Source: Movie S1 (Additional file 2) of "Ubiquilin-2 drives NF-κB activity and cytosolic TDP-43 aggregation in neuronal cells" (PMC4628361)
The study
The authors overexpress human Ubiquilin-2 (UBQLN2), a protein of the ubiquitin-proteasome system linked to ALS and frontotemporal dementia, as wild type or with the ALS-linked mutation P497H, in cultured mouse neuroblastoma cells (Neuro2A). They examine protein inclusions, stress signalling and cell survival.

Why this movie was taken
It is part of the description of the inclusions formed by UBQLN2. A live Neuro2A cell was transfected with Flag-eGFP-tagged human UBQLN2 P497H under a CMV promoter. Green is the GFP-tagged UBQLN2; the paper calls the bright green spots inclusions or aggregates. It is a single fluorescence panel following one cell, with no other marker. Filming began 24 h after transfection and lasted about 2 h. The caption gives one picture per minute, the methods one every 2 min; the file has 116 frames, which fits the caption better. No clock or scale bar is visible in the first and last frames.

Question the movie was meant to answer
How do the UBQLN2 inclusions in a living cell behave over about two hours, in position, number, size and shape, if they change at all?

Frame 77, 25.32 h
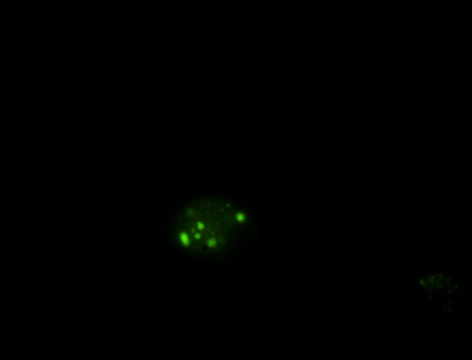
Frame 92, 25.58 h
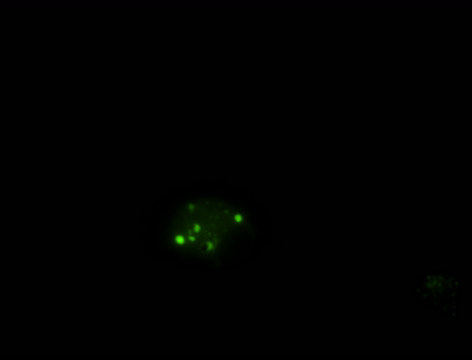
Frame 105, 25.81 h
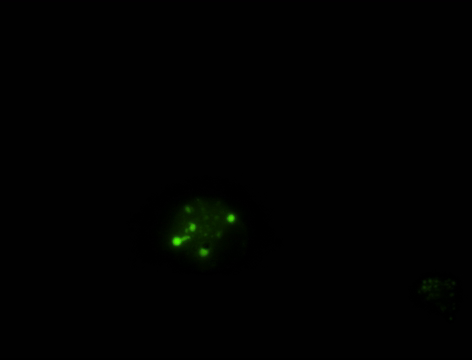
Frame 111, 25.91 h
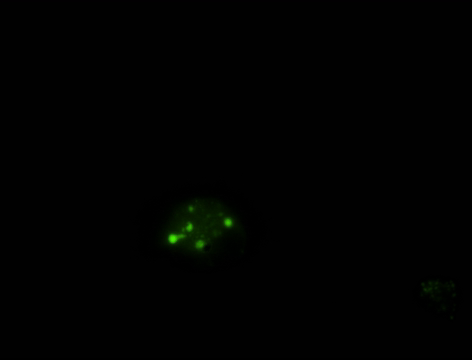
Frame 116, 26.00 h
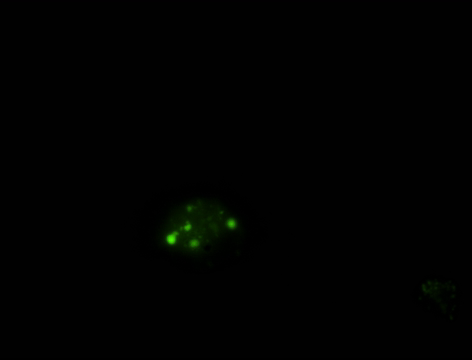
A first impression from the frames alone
An inclusion stretches into a bar before contact, then persists as an arm on a larger round body. Seen: the lower central inclusion is roundish near 25.20-25.36 h, becomes a bar or bent rod by 25.48-25.60 h while still separate, touches the edge body by about 25.70 h, and remains a narrow arm to about 25.93 h before shortening to a stub. Established: surface tension drives a free fluid droplet toward a sphere, and a smaller droplet normally relaxes faster. Inference: because elongation precedes visible contact, fusion alone does not explain the rod. A pull from a filament or membrane, confinement in a narrow space, or a stiffer interior is needed. The edge body stays round throughout, so the two joined bodies may differ in material state or attachment.

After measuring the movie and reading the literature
Protein clump lengthens, touches neighbour, leaves shrinking arm
In one living cell a small ubiquilin-2 clump became oblong about a dozen frames before it touched a larger clump, then stuck out of it as an arm that slowly shortened, which fits a thick, slowly flowing droplet but does not show what deformed it.

What cannot be tested comes first. There is one widefield movie, with no cytoskeletal or membrane marker and no drug or bleaching, so neither the force nor the material state is shown. The counts are one inclusion in one cell, and one lasting arm among three mergers followed.

The shape change itself is real. The small central inclusion was near-round at frames 68-77 (aspect ratio about 1.1) and clearly oblong at 86-95 (1.4-1.6). Simulated round spots at frames 88-97 never exceeded 1.22, and a distant inclusion stayed round. The gap to the edge body filled only at 97-99, that is by 25.70 h. Elongation led visible contact by about 11-13 frames, so fusion did not cause it. The arm then lengthened for 3-4 frames and shortened with a time of about 11 frames.

Several results narrow the first reader's inference. The inclusion had been oblong before, in frames 12-27, and rounded up without merging. The bar pointed within 8 degrees of the edge body at 88-91 but 18-34 degrees away at 92-98, so a pull toward that body is poorly supported. The edge body was itself oblong at times.

The best account is a viscous droplet deformed by something unidentified and then merging slowly. It needs no solid core. Light is consistent with the arm draining into the edge body once whole-cell dimming is removed: arm down 19%, edge up 9.5%, sum steady. The raw edge signal shows no rise (p = 0.60). Other results also count against a simple droplet. The three mergers took 2-5, about 10 and about 11 frames, and the second rebounded to 1.64. I looked for a dark organelle pressing on the bar, as one visibly does on another inclusion, and found no dip where the known dark body gives a clear one. A flat disc tilting edge-on also remains possible before contact, because the length in 91-95 was little above that of the round state.

The source paper reports that small inclusions combine with large ones, in three cells. Its Fig. 4c shows this cell too small to resolve an arm; Figs 3g and 4b and Additional file 1 add nothing on it, and the passages read describe no bar or arm. The nearest opened paper shows elongated, relaxing stress granules within microtubule networks, where elongation does not mean hardening. UBQLN2 puncta are already known to fuse and to be irregular. What remains new is a single example in this protein, with times that double if the Methods interval is right.

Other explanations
1. Flattened or curved disc tilting edge-on. For: long sigma in 91-95 (2.25 px) is little above the earlier round state (2.07) while short sigma fell 1.9 to 1.4-1.5; summed light changed little (about 2200-3400, noisy). Against: long sigma 2.56 in 86-89; the joined structure then lengthened. Open for the pre-contact bar, not for the arm's extension. About 0.22.
2. Directed pull along a filament or membrane toward the edge body. For: the centre gap closed in steps, 14.4 to 12 px (75-81) and 12.0 to 9.5 (95-97); the bar was aligned within 8 deg at 88-91. Against: the gap was flat (11.5-12.6 px) in 86-95 and the bar was 18-34 deg off in 92-98. About 0.12.
3. Stiffer or gel-like small inclusion. For: slow, bent, still not round at the end, unequal merger times. Against: it rounded up earlier and the arm shortens. As a true solid about 0.06; a stiff fluid is not separable from the best explanation.
4. Moulding by a dark organelle at the bar. Seen at another inclusion (crescent and ring), but no dip at the bar. About 0.03; an organelle too small to resolve is not excluded.
5. Depth overlap without continuity, or rotation of a joined pair in depth. For: single widefield plane, and the edge pair's rebound. Against: valley filled above 0.9 for several frames and progressive shortening. About 0.07.
6. Noise, halo, motion blur, repeated frames: very unlikely for frames 86-98.

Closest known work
Nearest, PMC9106579 (opened, passages read): stress granules are often elongated (AR above 1.5, up to 5.2), fit elongated gaps in the microtubule network, and relax in live imaging, so elongation is 'not a sign of granule hardening'. Same: oblong, reversible cytoplasmic body without fusion. Differs: G3BP1 granules, microtubules imaged. What is left as new is only one UBQLN2 P497H inclusion showing this before a slow merger.
PMC7801659 (opened, passages): eGFP-UBQLN2 puncta fuse on film, recover slowly from bleaching, larger ones less circular. Differs: wild type; no pre-contact bar or arm in the passages read; its movies were not seen and could show one.
PMC10933299 (opened, passages): P497H bleaching recovery not different from wild type; irregular granules scored. Argues against a solid body.
PMC8514506 (not opened, abstract opening): finite shear relaxation in condensate fusion in vitro.
PMC7946874 (opened, abstract and introduction passages): viscous nuclear droplets with limited fusion through DNA tethering.
PMC4495639 (opened, passages): mutant UBQLN2 inclusions in mice and cultures; nothing found on live shape.

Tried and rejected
Round-spot null: rejects noise and halo at the tested frames 88-97, but not at 82, where the null reached 1.44. Upper-right inclusion as optical control: round. Dark body beside the bar: side brightness differed (37-41 against 48-57), but the full profile has no dip, so it is cell-scale shading. Raw light transfer to the edge body: not detected; appears only after normalising to cell light. First-draft statement that arm light halved: replaced by 25% (19% normalised). Point-spread width from neighbour-cell puncta: sigma median 1.5, quartiles 1.3-2.8 px, too broad for deconvolution. The 50% length in a check jumped to 17.5 px by catching a satellite spot; replaced by components. Arm tip 9.5-11 px from the upper central body in 102-115: fit-derived, not relied on.

